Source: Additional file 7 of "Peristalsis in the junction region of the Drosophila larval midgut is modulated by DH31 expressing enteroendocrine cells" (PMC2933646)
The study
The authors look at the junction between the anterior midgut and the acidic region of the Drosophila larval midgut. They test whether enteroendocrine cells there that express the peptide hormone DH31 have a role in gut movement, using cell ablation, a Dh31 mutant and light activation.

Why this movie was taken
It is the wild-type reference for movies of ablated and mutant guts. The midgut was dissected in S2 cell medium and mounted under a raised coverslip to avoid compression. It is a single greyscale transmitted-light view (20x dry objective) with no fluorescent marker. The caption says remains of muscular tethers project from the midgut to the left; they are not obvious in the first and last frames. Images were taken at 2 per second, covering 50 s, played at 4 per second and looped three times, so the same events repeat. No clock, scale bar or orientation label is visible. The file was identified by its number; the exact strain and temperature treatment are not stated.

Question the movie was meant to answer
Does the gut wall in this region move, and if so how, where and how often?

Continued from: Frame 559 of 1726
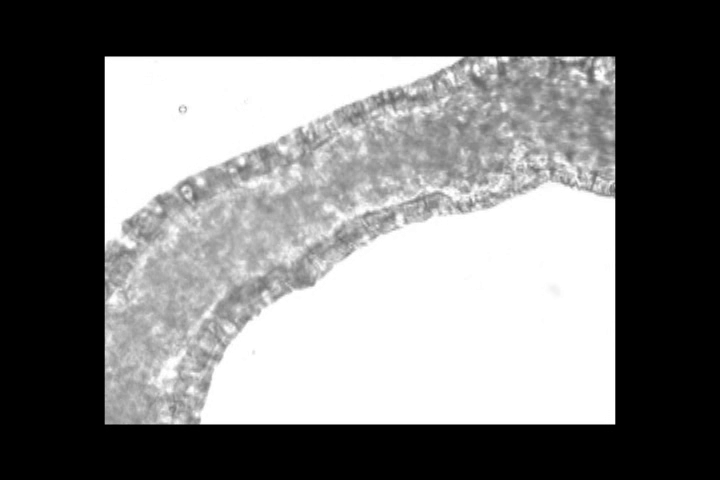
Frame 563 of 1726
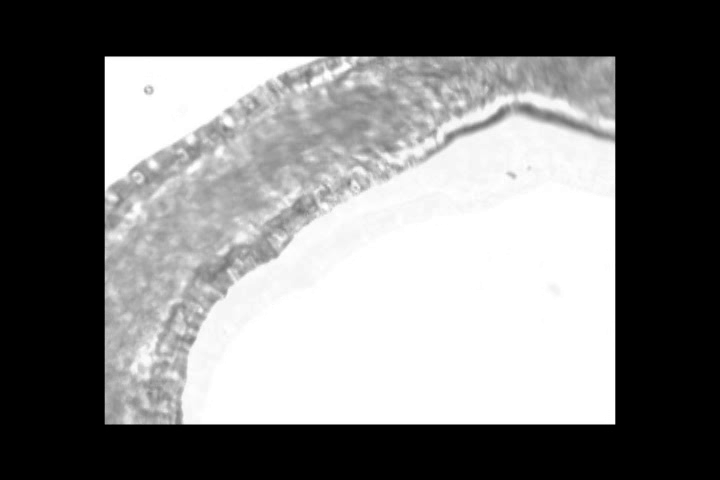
The gut reverses the stroke within about half a second, and the far end now swings strongly toward its convex side. The far kink moves roughly twice as far as the concave step near mid-segment and bends more sharply, so the tube is flexing there. The convex-side particle moves about as far as the mid-segment, so fluid drag or a shift of the preparation may contribute, but neither explains the larger swing at the kink. Mid-width barely changes, which again favours longitudinal muscle or a pull from beyond the view over a circular squeeze. The sharp double edge at the kink is wall leaving the focal plane.

Streaked food now reaches mid-segment beside sharply resolved wall cells, and denser contents lie nearer the bend relative to those cells. Food has probably surged toward the bend, perhaps displaced by the sharpening kink or pressure from out of view. This is the best sign yet of transport, though it may be sloshing back and forth. The cleft I thought might herald a squeeze has left the view, leaving that idea untested.

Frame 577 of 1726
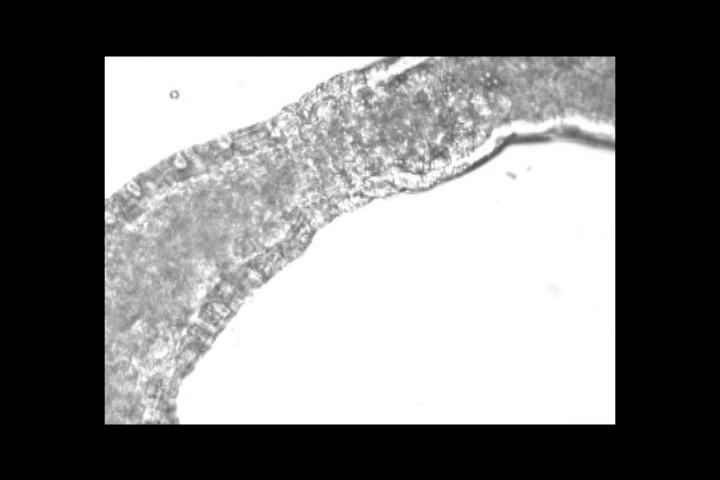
The circular visceral muscle makes a sixth squeeze, about twelve seconds after the fifth. Within about half a second the concave wall straightens, with an angular fold below the bend. In the next half second both walls dip inward near mid-segment, making a waist between a tenth and a fifth narrower while the tube bulges beyond it. Two-sided indentation fits circular fibres better than sliding. The site is the same as before, but the order differs: the large bodily pull came first this time. The gaps of about eight, nine, ten, six and twelve seconds suggest a recurring site without a fixed interval.

The whole segment then slides toward the far end by roughly a quarter of its width and the kink opens, probably through release of the pull or recoil, although the convex-side particle moves too. The waist becomes shallower but is still there. Denser food lies beyond it and the lumen stays open, so the earlier surge was probably sloshing, not lasting transport.

This view matches the opening one, yet it follows smoothly from the last: the same wall cells, waist and loose particles carry over. The opening image was therefore probably taken at the end of the recording. The smooth edge of the far limb is wall out of focus, as when both whole walls blurred in an earlier swing, so it does not mark the junction.

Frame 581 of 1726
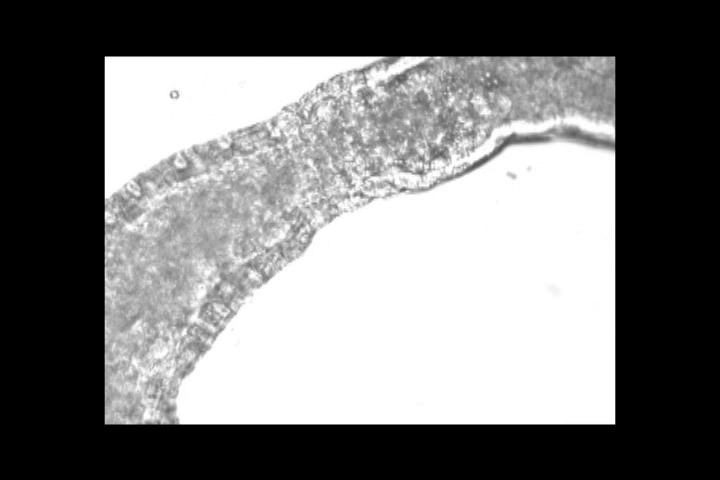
The gut shows no change here: every wall cell, pale inclusion, lumen granule and loose particle keeps its place. This tells us nothing about muscle rest, because each acquired image spans about five movie frames, so both views are the same image shown twice.

It is also the opening image, at the point where the second loop should begin. It continues the movement just before it, with the same waist, wall cells and particles slightly displaced, whereas at the start of the movie it did not match the view that followed it. The last image of the recording was therefore probably placed first. The sixth squeeze stands, because its waist was already present and deeper before this image appeared, and here it is caught while relaxing.

That leaves six squeezes in one loop, with gaps of roughly eight, nine, ten, six and twelve seconds. They begin near the bend that carries the tether stub, so they probably lie at or just beside the junction. Events from here should be repeats, not new evidence of rhythm.

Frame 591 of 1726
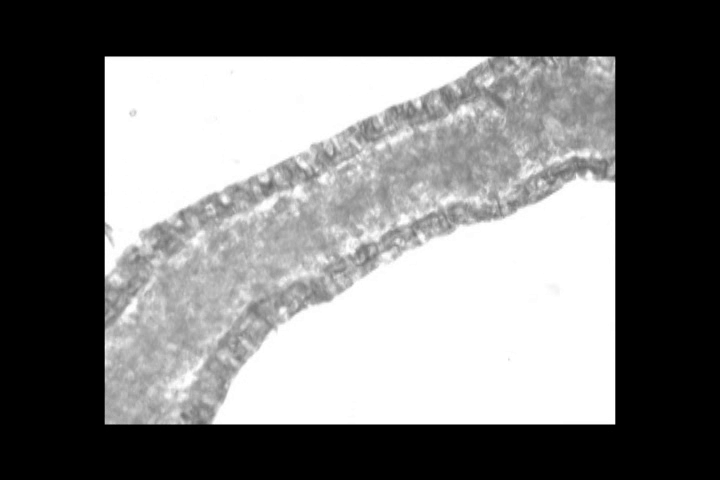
After the loop restarts, the gut makes a small lengthwise tug near the bend and shows no local squeeze. The wholesale swap to this enterocyte-lined stretch recurs at the same point, so it belongs to the recording and not to muscle, as I suspected.

In the next half second or so, the wall around the bend, its tether remnant and the concave fold shift toward the far end and the convex side. They move roughly twice as far as the far part of the tube and the loose particles. Longitudinal visceral muscle, or a pull from the limb outside the view, probably moves the bend, while fluid flow or preparation drift explains the shared part. In the following half second, both walls continue the same way by a smaller amount, and the bend still moves about twice as far as the far part, so the tug is fading rather than giving way to drift alone.

The width hardly changes, the lumen stays open, and the denser food keeps its place in the farther half. This replays the quiet lead-in to the first squeeze and adds no independent cycle.

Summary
The larval midgut is an enterocyte-lined tube moved by circular visceral muscle, which narrows it, and longitudinal muscle, which shortens or bends it. Times assume that the first loop ends near frame 577 and lasts the 50 s given in the caption; the loop holds about 120 different images, which at 2 per second would be 60 s, so times and gaps could be a fifth longer. The same sequence recurs: the wall folds near the bend, the narrowing moves to mid-segment, and the whole segment is pulled toward its convex side and back. It happens near 4 s, 12 s, 21 s, 32 s and 37 s (frames 45–69, 137–160, 247–271, 367–371 and 433–447), with swings and pauses of some seconds between. The waist is about 10–20% narrower than at rest. A later fold releases without a squeeze at 45–48 s (frames 523–559), then a large swing moves food locally and a sixth squeeze follows near 50 s (frames 574–577). The lumen never closes. After the restart (frames 581–591) events repeat, so they add no independent cycles. Circular squeezing plus longitudinal pulling explains most movement, although pulls from neighbouring loops could contribute.

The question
The movie largely answers this. The wall moves by local folding, shallow squeezing and whole-segment swinging. Six squeezes occur in one loop, with gaps of about eight, nine, ten, six and twelve seconds, so movement recurs every nine seconds or so without a fixed interval. In the first five, the narrowing starts near the bend and reaches mid-segment within about a second while the tissue slides the other way, which fits a short travelling contraction of about one tube width. Long-range peristalsis and net food transport are not shown. The forked tether stub sits on the convex wall at the bend (frames 103–137). Tethers attach beside the DH31 cells (PMC11584180), so the squeezes probably start within about a tube width of the junction, though no marker confirms it. The smooth refractile edge in some frames is wall out of focus and does not mark the junction. Without the ablated and mutant guts, the movie cannot show whether DH31 cells drive the contractions; in other work, dissected Dh31 mutant guts still show strong contraction waves (PMC11584180).

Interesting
First, a bodily pull follows each of the first five squeezes within about a second, but precedes the sixth. Circular and longitudinal fibres may be coupled, or both may respond to one signal. I am fairly confident of the usual order but not of coupling. Calcium imaging in each muscle layer, with neighbouring loops held still, would test it.

Second, the squeezes start near the tether stub and run away from it. The tether insertion, or cells beside it, might act as a starting site. My confidence is low to moderate, because the limb on the other side of the bend is out of view. Imaging both limbs, with the DH31 cells labelled and the tether intact or cut, would show whether contractions begin there.

Third, the fold below the bend can form and release without a clear mid-segment squeeze (frames 523–559). Some contractions may start locally but fail to spread. My confidence is low to moderate, because only one failure is clear. Longer recordings that map wall position and muscle calcium along the gut would show how often this happens.

Fourth, food shifts along the axis during strokes (frames 559–563), yet denser food usually keeps its place. Movement here may mix food more than propel it. I am fairly confident of local shifting but not of this function. Fluorescent beads fed to larvae and tracked over minutes could separate mixing from transport.

